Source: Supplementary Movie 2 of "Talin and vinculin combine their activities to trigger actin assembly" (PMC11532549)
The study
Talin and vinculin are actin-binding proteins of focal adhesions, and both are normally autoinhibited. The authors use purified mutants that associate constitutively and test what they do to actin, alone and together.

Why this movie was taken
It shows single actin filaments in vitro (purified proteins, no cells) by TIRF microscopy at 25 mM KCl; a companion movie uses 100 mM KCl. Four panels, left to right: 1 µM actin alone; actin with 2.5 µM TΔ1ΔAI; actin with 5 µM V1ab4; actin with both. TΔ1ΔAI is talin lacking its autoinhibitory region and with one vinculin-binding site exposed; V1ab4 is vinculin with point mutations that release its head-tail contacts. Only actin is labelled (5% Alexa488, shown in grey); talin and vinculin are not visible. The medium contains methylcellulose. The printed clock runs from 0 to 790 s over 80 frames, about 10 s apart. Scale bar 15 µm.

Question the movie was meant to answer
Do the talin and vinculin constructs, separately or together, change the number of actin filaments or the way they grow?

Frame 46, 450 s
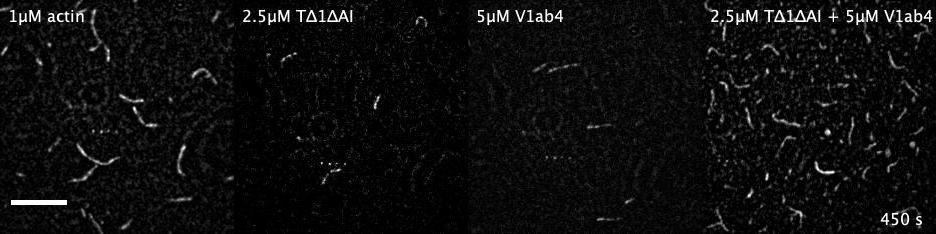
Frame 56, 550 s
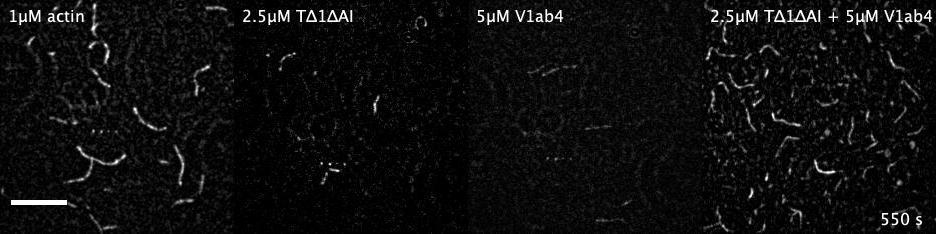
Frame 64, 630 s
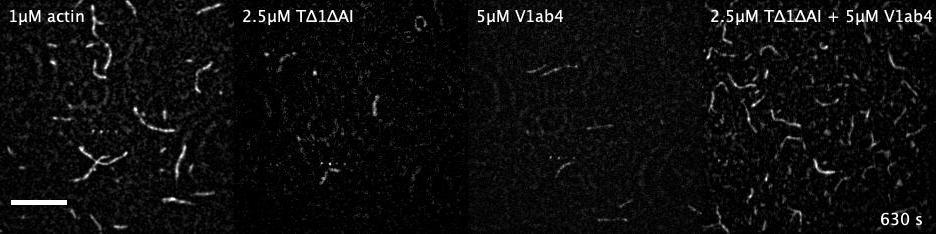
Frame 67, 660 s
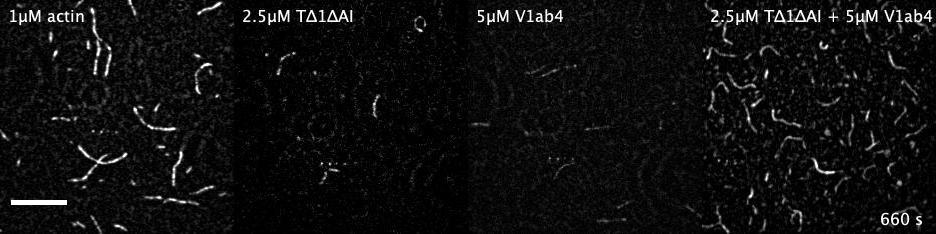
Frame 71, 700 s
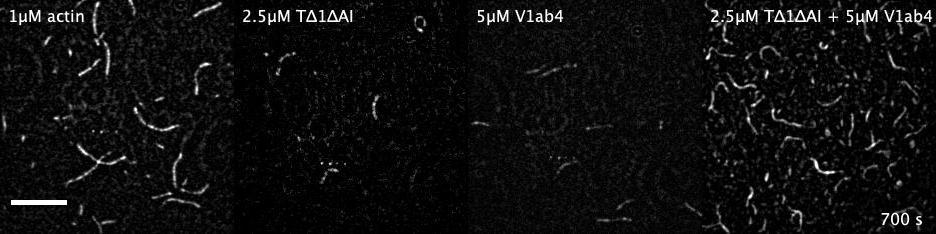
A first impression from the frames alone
A barbed end that had grown steadily nearly stops, while filaments a few micrometres away continue. The right tip of this filament advances strongly from about 170 to 420 s (several micrometres, near the control rate). It then gains only about 1-2 µm from 450 to 790 s, with almost none after about 550 s, where the free rate predicts about 7 µm. The left end stays within about 1 µm, so sliding does not explain the plateau. The curved filament above it and the side filament crossing it keep lengthening, so this is a single-end event and not monomer depletion. Pausing of individual ends is known in TIRF actin assays and is often linked to photodamage. If pauses accumulate with exposure, mean rates in all four conditions could mix slow growth with arrested ends.

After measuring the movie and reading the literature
Actin ends can stop growing without capping proteins
In the control with no talin or vinculin, one actin filament grew steadily and then stopped for at least 280 seconds while two of its neighbours kept growing, so the kind of pause the study uses as its sign of capping can also occur in actin alone, for a reason that this movie cannot settle.

The cause of this stop cannot be tested here: the movies contain no change of light dose, surface or monomer, and nothing but actin is visible. What can be tested is whether the stop is real, and it is.

A growing filament should keep adding subunits at its fast (barbed) end while monomer lasts. The lower curved filament of the actin-alone panel lengthens at 21.7 nm/s until 510 s (95% range 495-525 s), then at a rate not distinguishable from zero until the movie ends. Three thresholds agree. The first reader was right about the event but set it too early: growth went on to about 510 s, and a complete stop of at least 280 s follows, about 6 µm of missing growth.

The stop is local. The curved filament above continues at 22-24 nm/s and the crossing filament, more noisily, at about 18-22 nm/s. It is also not unique. Of seven hand-chosen actin-alone filaments seen growing at 25 mM KCl in Movies 2 and 3, three stop or nearly stop, three continue, and one is unreadable. This is not a frequency. At 100 mM neither of two readable filaments stops fully, but one slows for a while, so absence there is not shown.

Why ends stop is inference. In three of three stopped ends the tip became relatively brighter and its median step smaller, unlike two of two growing ends, as expected for a tip near the glass. But the focal tip's root-mean-square step is unchanged, scatter measures disagree between filaments, and one filament quietened at both ends. Surface holding is therefore only my leading guess (0.35); photodamage, the first reader's suggestion, and an unlabelled blocker remain close behind.

The paper does not report this in the passages I read. It uses pauses as its sign of capping by talin and vinculin (half-time 124 s at 25 mM), while Fig. 3E has no actin-alone curve and the actin-alone kymograph is from 100 mM. A referee asked about surface sticking; the reply used earlier work and bulk assays. A 280 s stop lies within the fitted durations (0.0056 per s leaves about 21% beyond 280 s, calculated). Rates were taken between pauses, so the feared mixing of rates does not directly apply, and bulk assays independently support capping.

Occasional pauses of barbed ends in TIRF are known and were earlier attributed to artefacts. New here is only their documentation in this study's own 25 mM controls. The useful next step is an actin-alone pause census there, with light dose and surface density varied.

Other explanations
Photodamaged or photo-crosslinked end, about 0.3: compatible with a late single-end stop; growth of neighbours in the same light does not exclude a chance event. Untested.
Residual capper or damaged actin, or joining of a short filament with a blocked end, about 0.25: nothing else is labelled. The upper-right filament gains about 1.6 µm in frames 49-51 before its plateau and a fragment lies near the focal tip in frames 53-54, but joining was not resolved.
Monomer depletion or whole-field failure, <0.03: neighbours keep about 18-24 nm/s.
Hidden growth (tip beyond the TIRF layer, bending, sliding), <0.05: contour length is constant to 0.15 µm with a bright terminus. The kymograph is aligned to the traced left end, and my independent speckle alignment failed, so this rests on tracing and on the steady look of the marks.
Breakage balancing growth, <0.03: no saw-teeth.
Blocking by the crossing filament, <0.05: contact is mid-contour, began earlier, and lies several µm from the tip.

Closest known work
Nearest: PMC4375888 (eLife 2015; opened by passages). Same: barbed ends in TIRF grow steadily with occasional pauses; it says earlier TIRF pauses (Kuhn and Pollard 2005; Fujiwara 2007) were attributed to artefacts and discusses surface effects and photo-dimerisation (Niedermayer 2012). Differs: tethered filaments, focus on pointed ends, no talin or vinculin. The older papers were not opened.
PMC11117073 (JCB 2024; opened by passages): pauses scored with IQGAP1; representative actin-alone traces shown without pauses. Same readout; differs in protein and in showing the control.
PMC11532549 (source; opened by passages): protein-dependent pauses only.
Left as new: only the documentation of such stops in this study's own actin-alone controls at 25 mM KCl.

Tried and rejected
Speckle cross-correlation for threshold-free growth gave false lags for the focal filament and several others; not used. Vertical filament of Movie 2: unreadable. Vertical filament of Movie 1: not traceable. Movie 3 top filament after about 690 s: not used. Full census and the single-protein panels: not done, so no pause frequency. Apparent clustering of three onsets near 500-530 s, across two movies: noticed, not interpreted. First version put surface holding at 0.5; lowered to 0.35 because the root-mean-square tip step did not change and other motion measures disagree.

